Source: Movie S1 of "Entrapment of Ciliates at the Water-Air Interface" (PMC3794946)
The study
The authors film free-swimming ciliates, mainly Tetrahymena thermophila (wild type, CH1) grown in PYD medium, and compare their behaviour near a water-air interface with that inside the medium. They also test the roles of oxygen, gravity and the physical properties of the surface.

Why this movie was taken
It is part of the basic description of cells at a water-air interface. Live Tetrahymena are seen with an upright microscope, 10x objective (NA 0.30), in dark field: cells appear bright on black, with no fluorescent marker. The interface is in focus; blurred bright shapes are cells out of the focal plane. No added treatment is mentioned. Single panel, 22 frames per second, displayed at the same rate, about 115 frames (about 5 s). No clock or scale bar is printed. The culture day, and whether the sample is a droplet on a slide or a shallow pool, are not certain for this movie.

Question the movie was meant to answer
How do the cells move at the water-air interface compared with cells elsewhere in the medium, and does an individual cell's movement change over time?

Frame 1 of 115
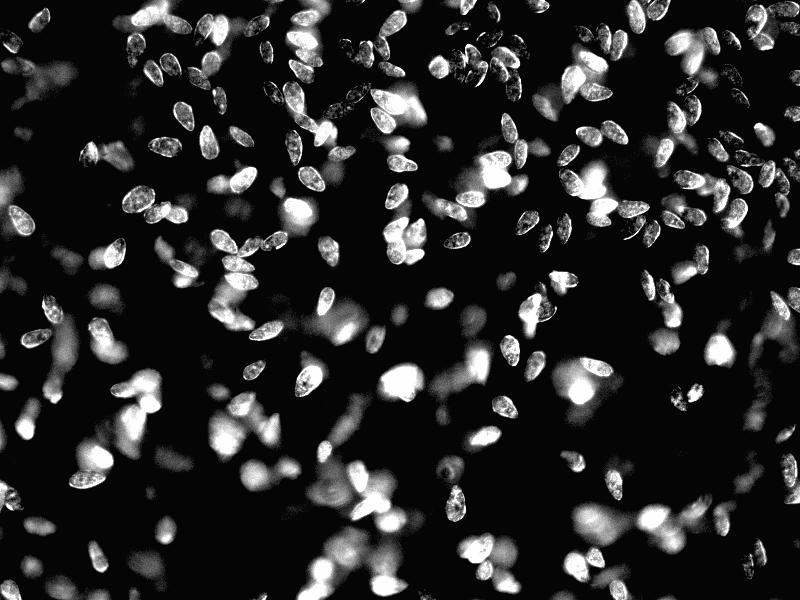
Each bright body is a single *Tetrahymena*, a pear-shaped ciliate known to be about 50 µm long, whose cortex carries lengthwise rows of several hundred motile cilia. Dynein motors bend each cilium, and neighbouring cilia beat slightly out of phase, so waves of beating pass along the cell. Because the power stroke is oblique to the cell axis, a cell in open medium normally rolls about its long axis as it advances along a helix, at several hundred µm per second. Viscosity dominates at this scale, so a cell stops almost as soon as thrust stops, and a nearby boundary can change its path.

The experiment asks whether reaching the air boundary changes this swimming, and whether a cell can switch between behaviours.

At the start, many cells already occupy the interface, where their cortex and granular interior, probably including food vacuoles, scatter light in sharp focus. Most lie with their long axes nearly flat along the surface, pointing in varied directions with no common heading. They are crowded in some areas and sparse in others, while blurred cells occupy other depths. Some blurred cells are drawn out into streaks, probably by swimming during the exposure, but one frame cannot establish speed, rotation or path.

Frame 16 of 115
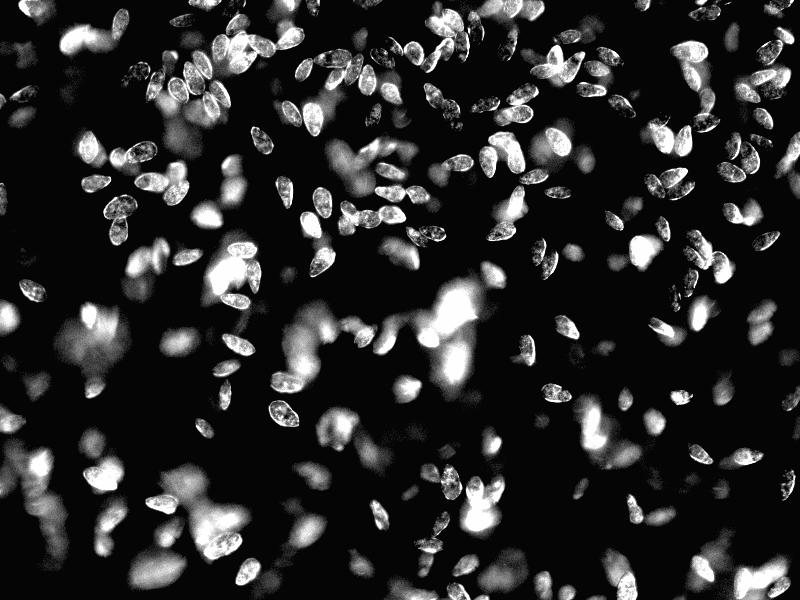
Cells held at the interface are turning within its plane while they advance, instead of driving straight ahead. Over about 0.7 s, one *Tetrahymena* travels a smooth arc of roughly three body lengths, its long axis swinging clockwise by nearly a right angle as its heading changes. Its larger neighbour covers little more than one body length, tapered end first, and veers counterclockwise, so turning has no single direction here. A few other sharp cells hardly change place.

Each cell's axis swings together with its path, which points to steady yaw from unequal ciliary thrust or drag around the body, not passive drift. Probably, cilia facing the air push against a thinner water layer than those facing the medium, so the oblique strokes no longer balance as they would during free rolling. A helix seen in projection could also bend a path, but these cells stay in focus throughout. Blurred cells beneath rearrange too quickly to match individually, consistent with faster swimming, though their speed remains unmeasured.

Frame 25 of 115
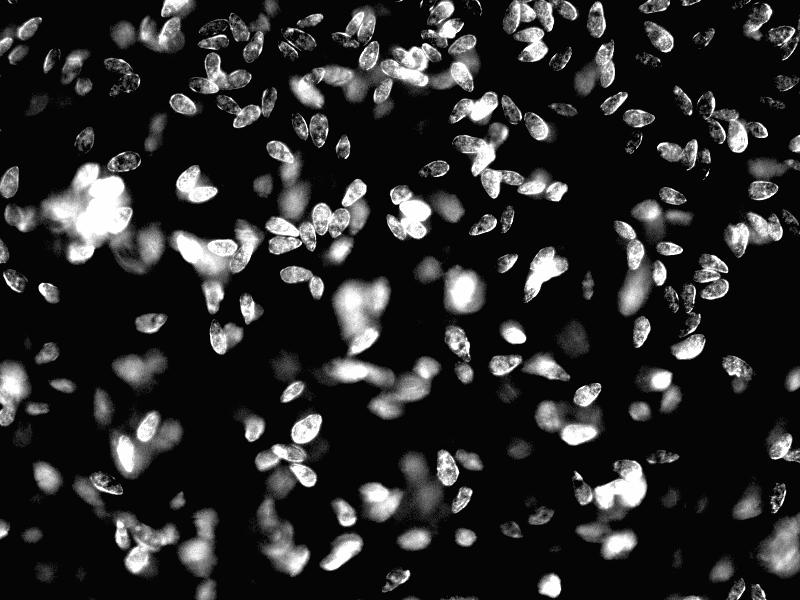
Two of the in-focus *Tetrahymena* are pivoting rather than travelling. The large cell that was already veering counterclockwise keeps turning the same way, swinging its axis through nearly another right angle in about 0.4 s while moving less than one body length. If it held that rate, it would close a circle only slightly wider than its own length in roughly 1.6 s. A nearby cell turns clockwise with a similarly small advance. Such persistence fits a sustained imbalance of ciliary thrust better than a brief avoiding reaction, in which ciliates back up and then reorient; neither cell visibly reverses.

Not every sharp cell is caught in this mode. A slender neighbour runs almost straight for more than two body lengths in about 0.2 s, several times faster. It may lie just under the surface, within the depth of focus, so its cilia remain more evenly loaded. Another small cell swims off on a bend and blurs, probably descending from the interface.

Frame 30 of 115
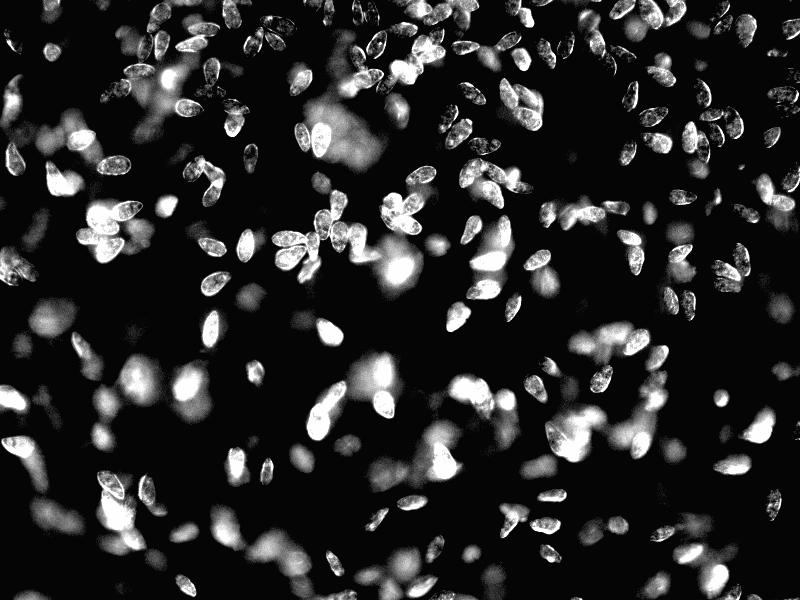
One *Tetrahymena* at the interface now shows tight circling as a continuous motion. In about 0.23 s it travels roughly one and a half body lengths, first almost along its own axis, then bending clockwise frame by frame until its axis has swung by some 70 to 80 degrees. At that rate it would close a loop about two body lengths wide in roughly a second. The smooth turn, without a stop or backward swim, again favours sustained unequal ciliary thrust over an avoiding reaction.

The surface does not impose one speed. A nearby cell creeps less than a body length on an almost straight course, and a large one scarcely moves while blurred cells come and go around it. That contrast argues against bulk flow carrying the population. Crowded surface cells also largely keep their neighbours as the deeper ones rearrange. The slow cells probably feel extra drag at the air boundary or beat more weakly, but individual cilia cannot be resolved here to decide.

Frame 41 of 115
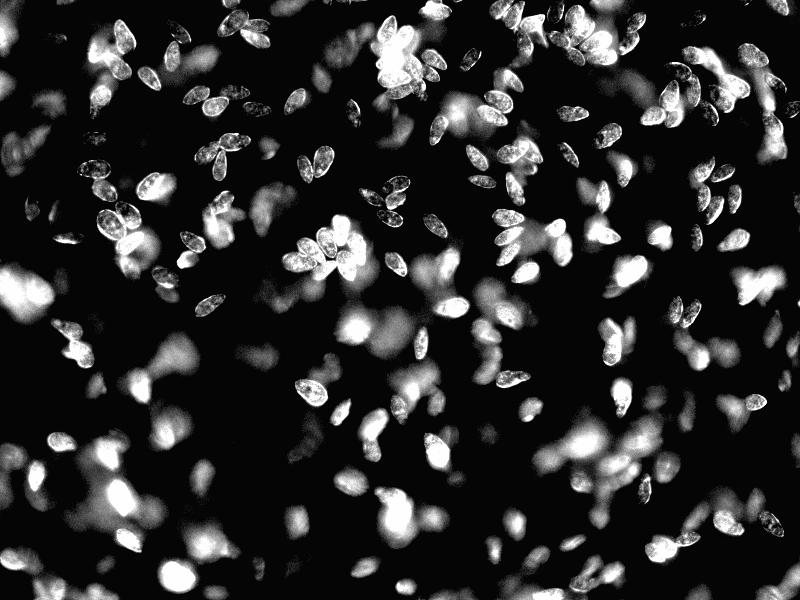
*Tetrahymena* in the slow surface mode are now gathering as well as turning. In about 0.5 s a loose chain of sharp cells, some already touching, closes into a compact rosette of about seven or eight, mostly by creeping and pivoting less than a body length each. A side-by-side pair nearby also holds together. Cells that barely advance cannot quickly leave a neighbour they bump into, and their ciliary flows may draw them closer; capillary attraction is another possibility. Conjugation is an unlikely explanation, because it normally requires starved cells of different mating types.

Individual surface cells keep their separate rates. One creeps half a body length without turning, while another advances under one length as its axis swings perhaps 40 degrees clockwise. By contrast, a slender cell runs nearly straight for over two body lengths in roughly a quarter of a second, then blurs, so it is probably diving into the medium. Being near the interface therefore does not trap every cell.

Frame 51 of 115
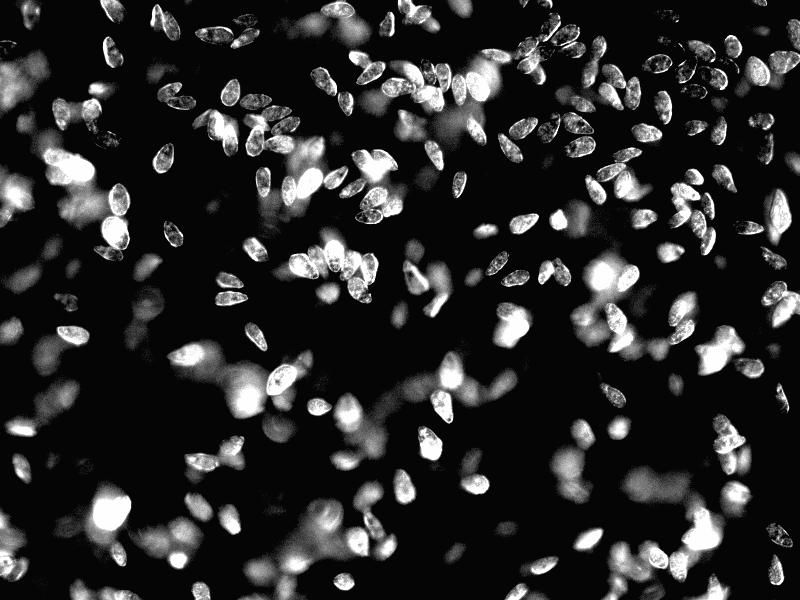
The surface groups are proving fluid: *Tetrahymena* in the slow mode jostle and rearrange rather than stick. Over about 0.45 s the rosette opens into a side-by-side row of roughly five or six cells without leaving its place, and a bright cluster nearer the crowded edge loosens into a string. This weakens firm adhesion or strong capillary attraction as the cause, and favours slow cells colliding and pushing past one another as their cilia keep beating. Swimmers passing beneath also add light, so the earlier clusters probably looked more compact than they were.

The large cell that has veered counterclockwise since the start now completes a full turn. Its axis swings by another 75 degrees while it moves just under one body length, so its heading has come round by about 350 degrees in 2.3 s, on a loop roughly 1.3 body lengths wide. Turning that lasts this long, tapered end first and without reversal, fits a standing imbalance of ciliary thrust. Of two close neighbours, one turns clockwise by some 45 degrees while the other barely changes heading, so a shared local current is an unlikely cause. Another large cell stays almost fixed as blurred cells beneath it are replaced, suggesting its thrust yields little net propulsion at the surface.

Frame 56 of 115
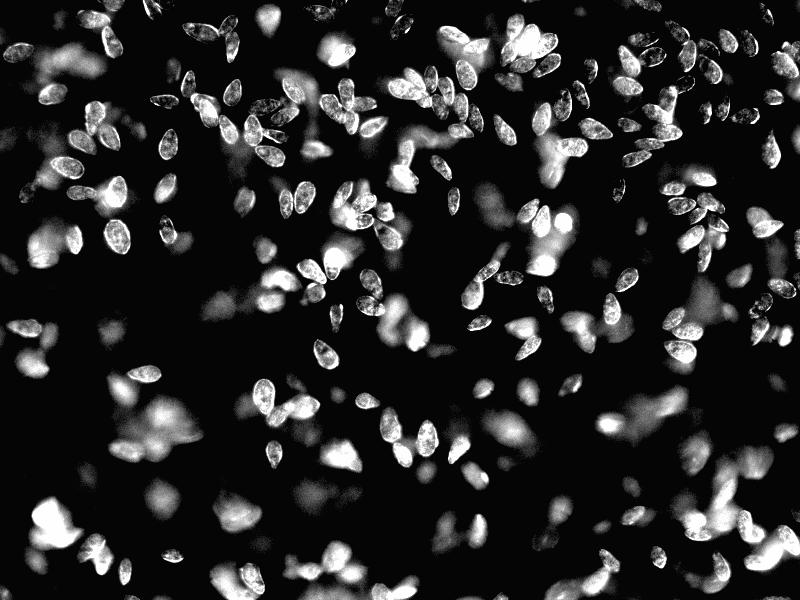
*Tetrahymena* are also joining the surface layer from below. Within about 0.23 s, two cells that began as blurs sharpen steadily while swimming nearly two body lengths, one into open space, the other up against a small cluster. A third also sharpens as it covers over two body lengths and reaches a slow cell. With the earlier cells that blurred as they left, this suggests two-way exchange between medium and interface. None of the three slows abruptly on coming into focus, so being near the boundary is probably not enough: the cilia may have to run very close to the air, closer than the depth of focus can show.

Resident cells keep to the slow mode. The former rosette splits into a trio, a pair and a single cell, each creeping less than a body length, further evidence against firm adhesion. The large circling cell carries on counterclockwise into a second loop, turning by roughly 50 degrees while advancing about 0.6 of a length, yet a small one near it runs almost straight for about two lengths.

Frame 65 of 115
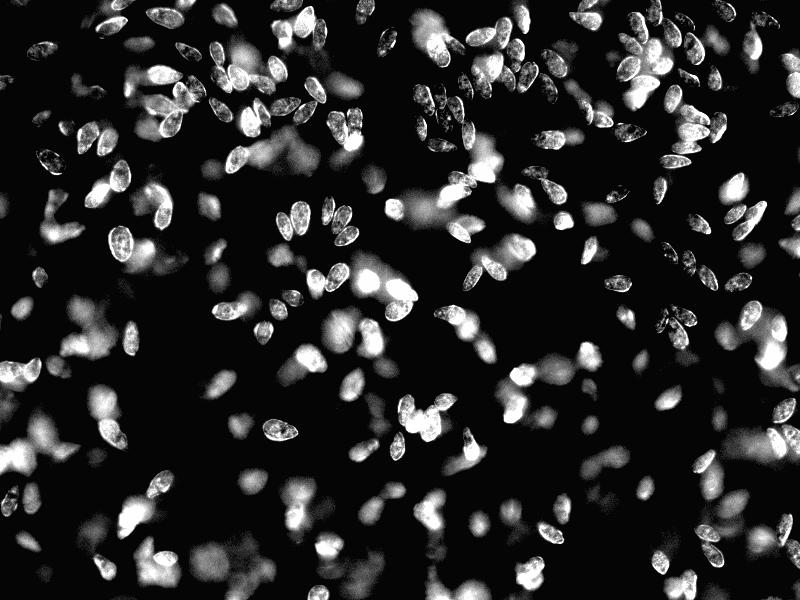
At the interface, slow *Tetrahymena* can keep company for several tenths of a second while each still steers for itself. Over about 0.4 s, a side-by-side pair shifts less than a body length and stays parallel, and three cells beside it hold a fan once it becomes clear. Another pair also stays together, yet one member swings clockwise by roughly 50 degrees and its partner much less. Loose pairing thus probably needs only weak propulsion, perhaps helped by ciliary flow, and not firm attachment.

A large cell pivots counterclockwise by about 80 degrees while advancing roughly one body length, near the turning rate estimated earlier, so sustained ciliary imbalance remains the best reading. A slender cell also pivots counterclockwise almost in place, then blurs and is lost, perhaps leaving the surface. Meanwhile cells gather around a nearly stationary one lower down, suggesting that slow residents obstruct arriving neighbours. Blurred cells reshuffle far faster below.

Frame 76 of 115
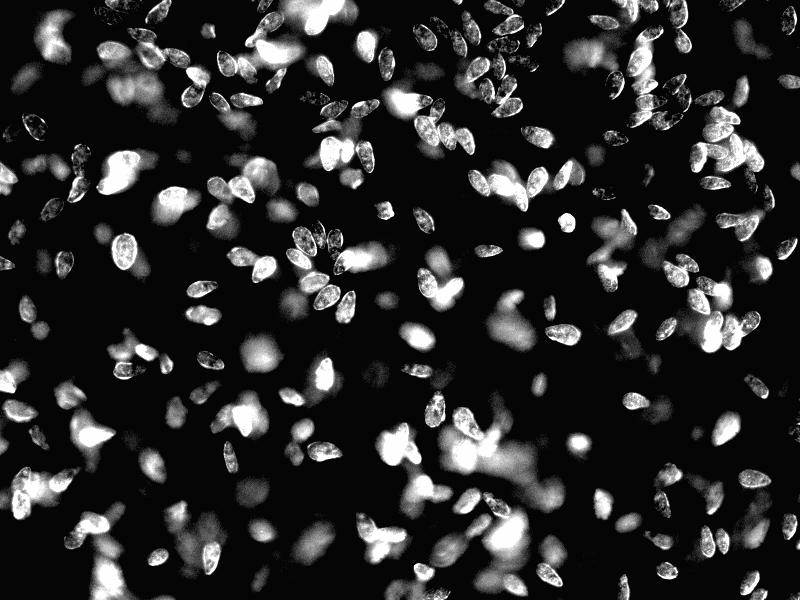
One *Tetrahymena* at the interface stops circling and speeds up, so an individual's movement is not fixed. The large cell that had turned counterclockwise almost without pause since the start, through about one and a third full turns, now holds its heading to within roughly 10 degrees. It creeps only about 0.3 of a body length in the first 0.3 s, then covers roughly one body length in the next 0.2 s, tapered end first, its pace more than doubling in the last two frames. Its ciliary thrust has probably become both more even and more effective, perhaps as it shifts slightly away from the air. Swimmers crossing beneath partly hide it as it accelerates, so its identity there is likely but not certain.

The opposite change is also suggested. A blurred cell comes up beside a slow resident and sharpens, then moves less than half a body length in about 0.2 s. Arrival against a neighbour and close to the air could both brake it.

The neighbouring pair and fan of three keep company while the pair turns counterclockwise by some 30 degrees. The lower cluster, by contrast, breaks up within about 0.3 s, so crowding alone does not hold cells. Another large cell remains almost fixed.

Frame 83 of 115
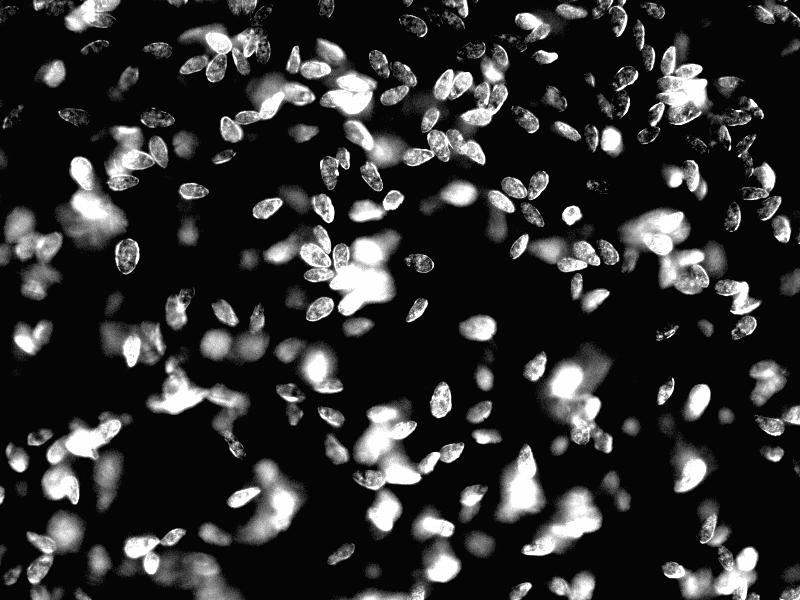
*Tetrahymena* in the same focal layer are still moving in two distinct ways, so being near the interface does not by itself set a cell's speed. Over about 0.32 s, one slender cell runs nearly straight for more than two and a half body lengths at an even pace, in focus throughout. At the usual cell length that is about 400 µm/s, typical of free swimming, so its cilia probably work in a full water layer just beneath the surface.

A second cell covers more than two body lengths on a straight course, going from sharp to blurred. It keeps roughly the same pace as it defocuses, so it was probably already free of the surface brake before it dropped away.

Slow residents stay slow. One pivots counterclockwise by roughly 60 degrees while shifting only about half a body length, again smoothly. Another creeps about a third of a length with little turning, and the large, nearly fixed cell still hardly moves. Such steadiness fits a persistent mechanical constraint, though weaker beating remains possible.

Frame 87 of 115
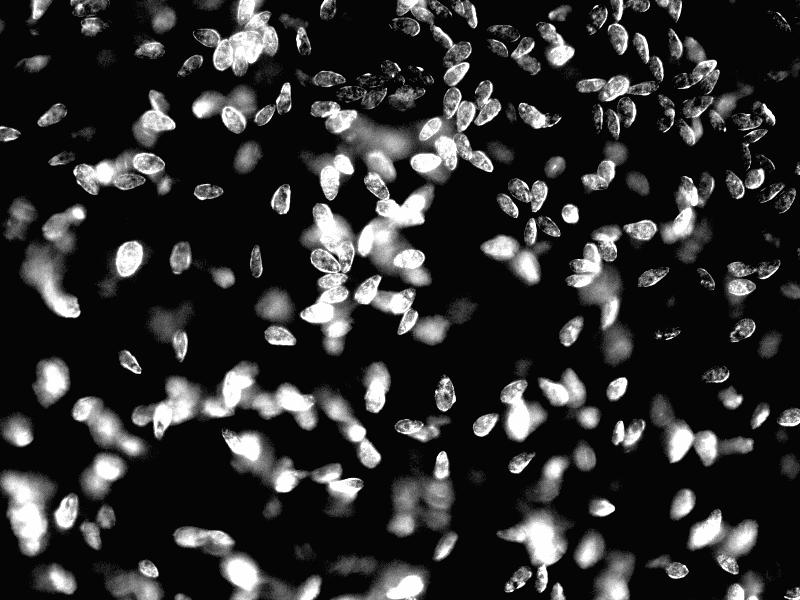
*Tetrahymena* at the interface again show steering and forward speed as separable. Over about 0.18 s, two neighbouring slow cells pivot in opposite directions: one swings clockwise by roughly 35 degrees almost in place, the other counterclockwise by a similar angle while shifting about half a body length. A shared current would hardly turn them oppositely, so each cell's own ciliary imbalance remains the likelier cause.

A blurred cell approaches a slow, slender one, sharpens and curves counterclockwise by nearly 50 degrees, yet covers almost two body lengths without obvious slowing. The turn may come from the boundary or from meeting its neighbour, but it suggests that asymmetric thrust can bend a path before any strong brake acts.

Another cell runs nearly straight for about two lengths at an even pace, sharp for most of the run, while the large, nearly fixed resident creeps only about a sixth of a length. Within the same focal layer, propulsion therefore still differs greatly between cells.

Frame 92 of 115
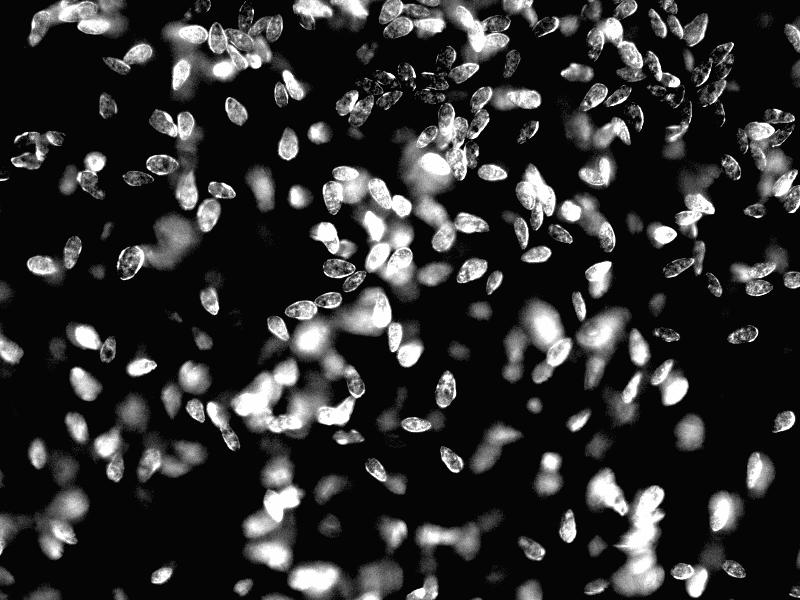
Meeting a slow resident does not by itself brake a *Tetrahymena*. A slender swimmer crosses beside, and partly behind, a nearly stationary cell, covering roughly two and a half body lengths in about 0.23 s without halting, while the resident creeps only about a fifth of a length. The swimmer probably runs slightly deeper, where its cilia work in a fuller water layer. Its wake does not visibly carry the resident along, so the earlier idea that residents obstruct arrivals probably applies only to cells at nearly the same depth.

Next to them, another slow cell pivots counterclockwise by about 30 degrees while shifting less than half a length, again smoothly and without reversing. The large, nearly fixed resident barely changes place or heading. A stack of slow cells staggers into a loose chain, with neighbours keeping their order; at its edge one cell blurs away and a different one arrives, so exchange continues around cells that stay slow.

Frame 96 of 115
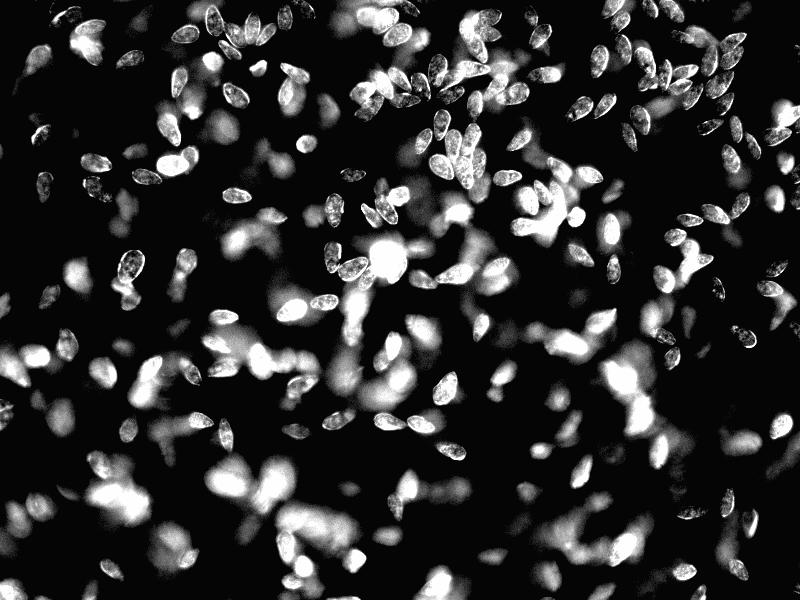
*Tetrahymena* in the slow surface mode can lose forward speed yet still turn fast. In about 0.18 s, one sharp cell swings counterclockwise by roughly 65 to 70 degrees while shifting only about 0.6 body length. If sustained, this would close a loop about one body length wide in around a second, the period estimated for the earlier circling cell but in about half the width. The contact with the surface therefore probably costs this cell more net propulsion than turning torque, so its cilia must still be beating strongly; feeble beating alone would slow both.

Two close neighbours below it pivot in opposite directions, one counterclockwise by about 35 degrees and the other clockwise by about 20, each shifting less than a third of a length. A sharp swimmer leaves their side and runs almost straight for about one and a half lengths, and neither is visibly dragged along. The large resident stays nearly fixed, so its two thrust effects may largely cancel, or its beating may be weak.

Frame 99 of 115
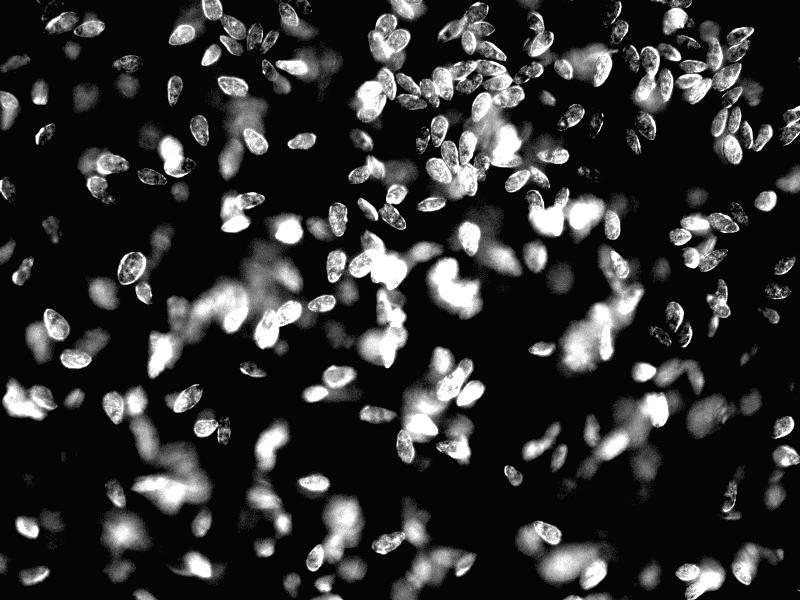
*Tetrahymena* at the interface show the same steering bias across very different forward speeds. Within about 0.14 s, one slow cell pivots counterclockwise by some 50 degrees while shifting less than half a body length. Beside it, two sharp cells separate in opposite directions, each covering over one and a half lengths while its axis also swings counterclockwise, by roughly 20 to 35 degrees. Turning therefore does not require a stalled cell; probably the ciliary imbalance persists while the surface brake varies with the gap to the air.

A blurred cell swims up about one length, sharpens and reaches a slow pair without slowing first, so contact, rather than nearness to the surface, could be what stops it if it stays.

Another slow cell creeps under half a length and comes against a thin neighbour while pivoting counterclockwise by about 30 degrees. The large resident remains fixed.

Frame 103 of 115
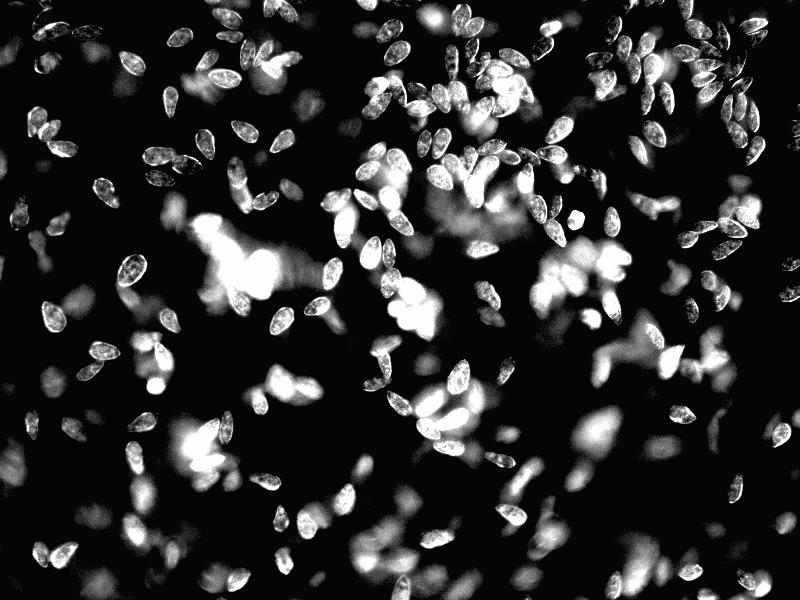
Slow *Tetrahymena* at the interface keep steering by their own cilia even side by side. Over about 0.18 s, one cell in a small group pivots smoothly counterclockwise by some 40 degrees while shifting about half a body length; its neighbour creeps only about a third of a length and turns slightly clockwise. That again points to thrust imbalance within each cell, not a shared current.

Other sharp cells cover more ground. One advances about one and a half lengths while bending counterclockwise by about 30 degrees. Another starts blurred, sharpens and travels roughly two lengths along a shallow counterclockwise curve at a nearly even pace, so arrival in this layer still brings no abrupt brake. A third runs straight for about one and a half lengths while its internal pattern and outline change, probably because it is rolling. Free rolling would even out the ciliary asymmetry over each turn, which could explain why its path does not bend. The large resident remains fixed.

